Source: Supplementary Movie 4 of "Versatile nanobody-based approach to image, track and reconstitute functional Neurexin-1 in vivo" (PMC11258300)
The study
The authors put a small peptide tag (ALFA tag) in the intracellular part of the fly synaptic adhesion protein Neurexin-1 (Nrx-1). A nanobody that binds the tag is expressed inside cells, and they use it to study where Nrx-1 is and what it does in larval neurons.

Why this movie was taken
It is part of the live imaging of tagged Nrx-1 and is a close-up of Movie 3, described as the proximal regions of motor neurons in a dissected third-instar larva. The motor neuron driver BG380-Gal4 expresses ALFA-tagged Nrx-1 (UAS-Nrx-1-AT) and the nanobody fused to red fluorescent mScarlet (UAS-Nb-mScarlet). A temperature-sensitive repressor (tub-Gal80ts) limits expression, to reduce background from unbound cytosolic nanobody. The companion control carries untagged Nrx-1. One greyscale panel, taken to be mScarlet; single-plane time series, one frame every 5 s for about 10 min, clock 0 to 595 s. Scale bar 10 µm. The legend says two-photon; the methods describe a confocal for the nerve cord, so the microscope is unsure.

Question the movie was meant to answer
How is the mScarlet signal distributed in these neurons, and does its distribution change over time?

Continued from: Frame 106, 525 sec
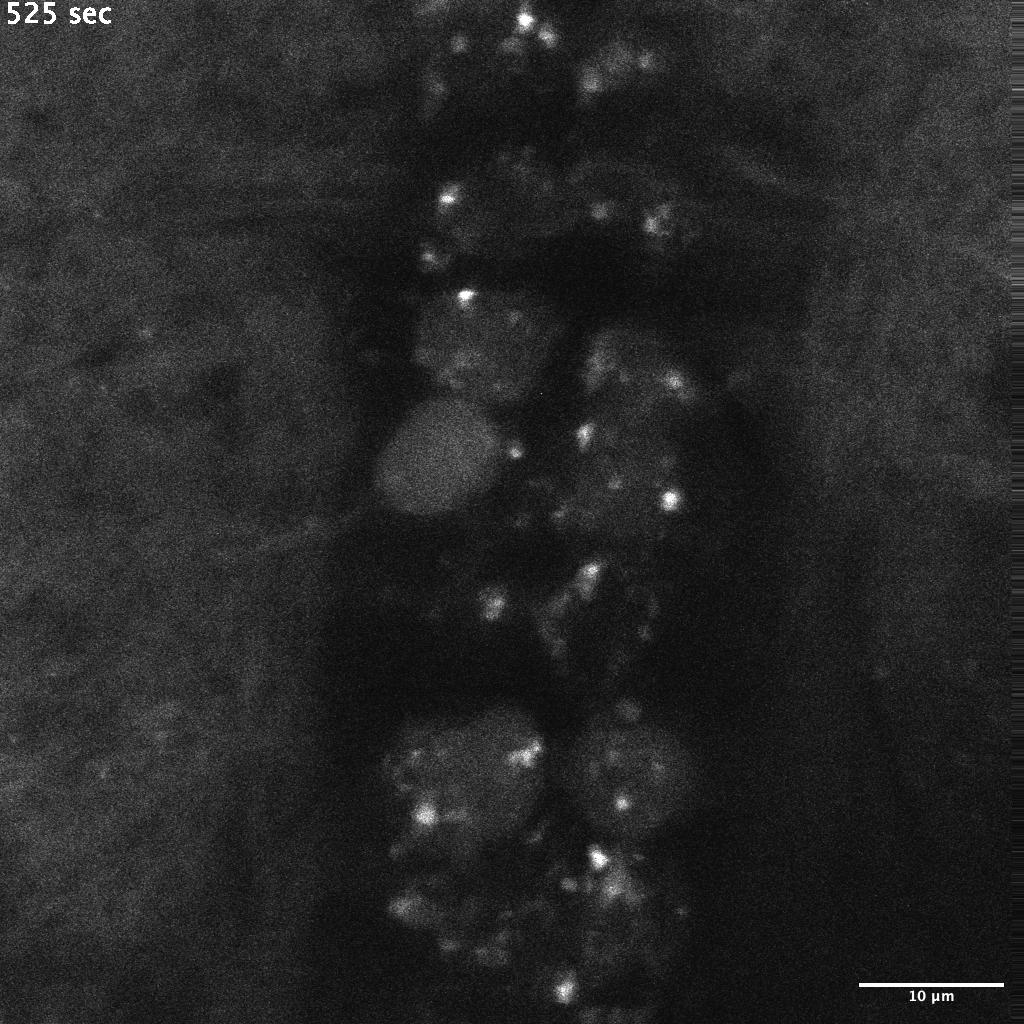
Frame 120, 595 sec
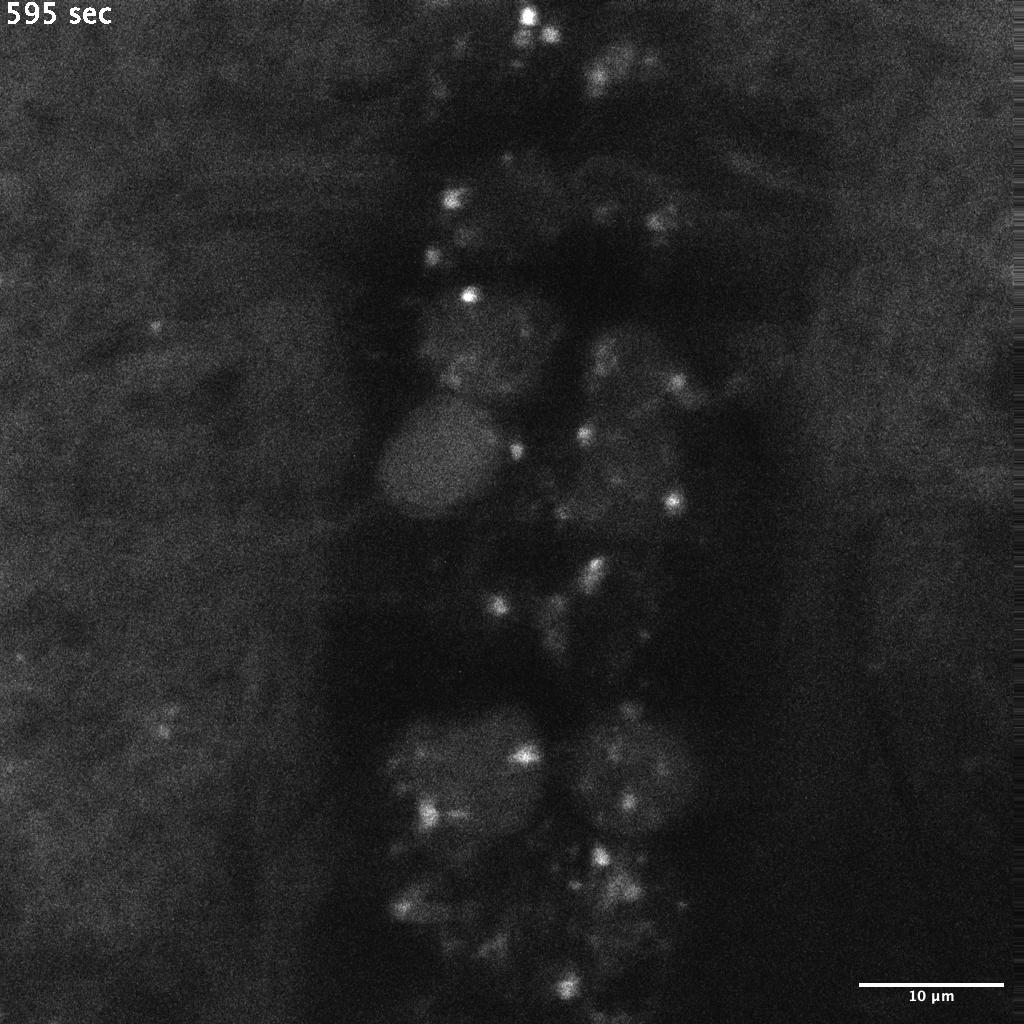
The somata end the recording with their tagged pool at the same sites but with fewer and dimmer puncta than at the start. In the large soma of the lower pair, the compartment facing its partner stays an oblique band through 585 s, then looks shorter and flatter at 595 s. The thin arm on the other side keeps fluctuating, while the partner's brightest punctum dims in place after 550 s, consistent with a shift in focus or local bleaching. The evenly glowing soma has lost about half its signal since the start without changing size, so bleaching contributes; one punctum in an upper soma nevertheless stays bright, so fading is far from uniform.

The evenly glowing soma shows no dark nucleus, as in the untagged control. Unbound nanobody-mScarlet, at about 40 kDa, is probably small enough to enter through nuclear pores, whose soft limit is often put at 40–60 kDa [PMC9437005]. A mid-column soma instead has mScarlet along the rim of a dark interior, perhaps tagged membrane around a nucleus with little free nanobody.

Carriers in the lateral neuropil are mostly at rest in this last interval: one speck holds within about a micrometre from 525 s to the end, and the one on the neurite stays near its new site. Over 10 min there is no clear net redistribution from the somata, though slow or out-of-plane export remains possible.

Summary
Motor neurons make Neurexin-1 in the soma and export it along axons on motor-driven vesicles. The cytosolic nanobody-mScarlet can mark tagged protein on any membrane along that route, plus its own unbound pool. From 0 to 595 s, most somata held mScarlet in large puncta, probably Golgi, endosomes, lysosomes or overexpression aggregates. These stayed within a micrometre or two, a shift partly shared with the whole tissue, so they behaved as anchored compartments. Smaller structures remodelled locally: thread-like forms appeared in the lower pair at about 190–200 s and 250–260 s, and an arm in one soma fluctuated and dimmed from about 375 s. In the lateral neuropil, small carriers moved: two ran inward along a process at 35–65 s, one shuttled out and back at 90–150 s, others ran inward at 235–255 s and 330–375 s, and one on a neurite paused from 405 to 460 s, then advanced about 4 µm toward a soma. Speeds were about 0.15–0.35 µm/s. One soma stayed diffuse throughout. Puncta became clearly fewer and dimmer.

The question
The movie answers the question well for distribution and partly for change. At 0 s most somata combine bright tagged puncta with a weak cytosolic haze, one soma is diffuse, and the neuropil holds a faint haze with sparse specks. The untagged control has evenly filled somata with only rare specks and no comparably bright moving specks in its neuropil, so the puncta depend on the tag; which organelles they are stays open. Small carriers move in both directions with pauses, and the long runs seen here are toward the column. I found no export from a soma, and inward cannot be called retrograde without traced neurites. The large puncta keep their sites but dim. Bleaching surely contributes: the diffuse soma lost about 55% of its signal, and control somata also fade. It does not explain everything, because one mid-column punctum nearly vanished while another in an upper soma stayed bright; focal drift, or loss of tagged protein or nanobody, could add to it.

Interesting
First, two pools share these neurons: large anchored compartments in the somata and small motile carriers in the neuropil. The carriers' pace matches the slow, bright retrograde vesicles of the adhesion protein Neuroglian, 0.2–0.4 µm/s [PMC5570280]. Confidence in movement is high, in its direction relative to the soma low. Sparse labelling of single neurons, faster imaging with Rab7 and Golgi markers, and loss of dynein or kinesin would test whether these are endosomes returning or new vesicles leaving.

Second, one soma stays diffuse among punctate neighbours and looks like control cells. It may have excess nanobody, little tagged Nrx-1, or poor health. Confidence in the difference is high, in the reason low. Staining for Nrx-1 and for nanobody separately, with a viability marker, would test this.

Third, the arm beside a bright compartment in the large lower soma fluctuates, and is a thin line again at 450 and 595 s. It could be an endosomal or Golgi tubule. It lies along the probable scan lines, but its width does not vary with that of the punctum beside it, which weakens a scanning artefact without excluding loss of focus. Confidence is low to moderate. Rotating the scan, imaging faster with Golgi and Rab markers, and disrupting microtubules would test it.

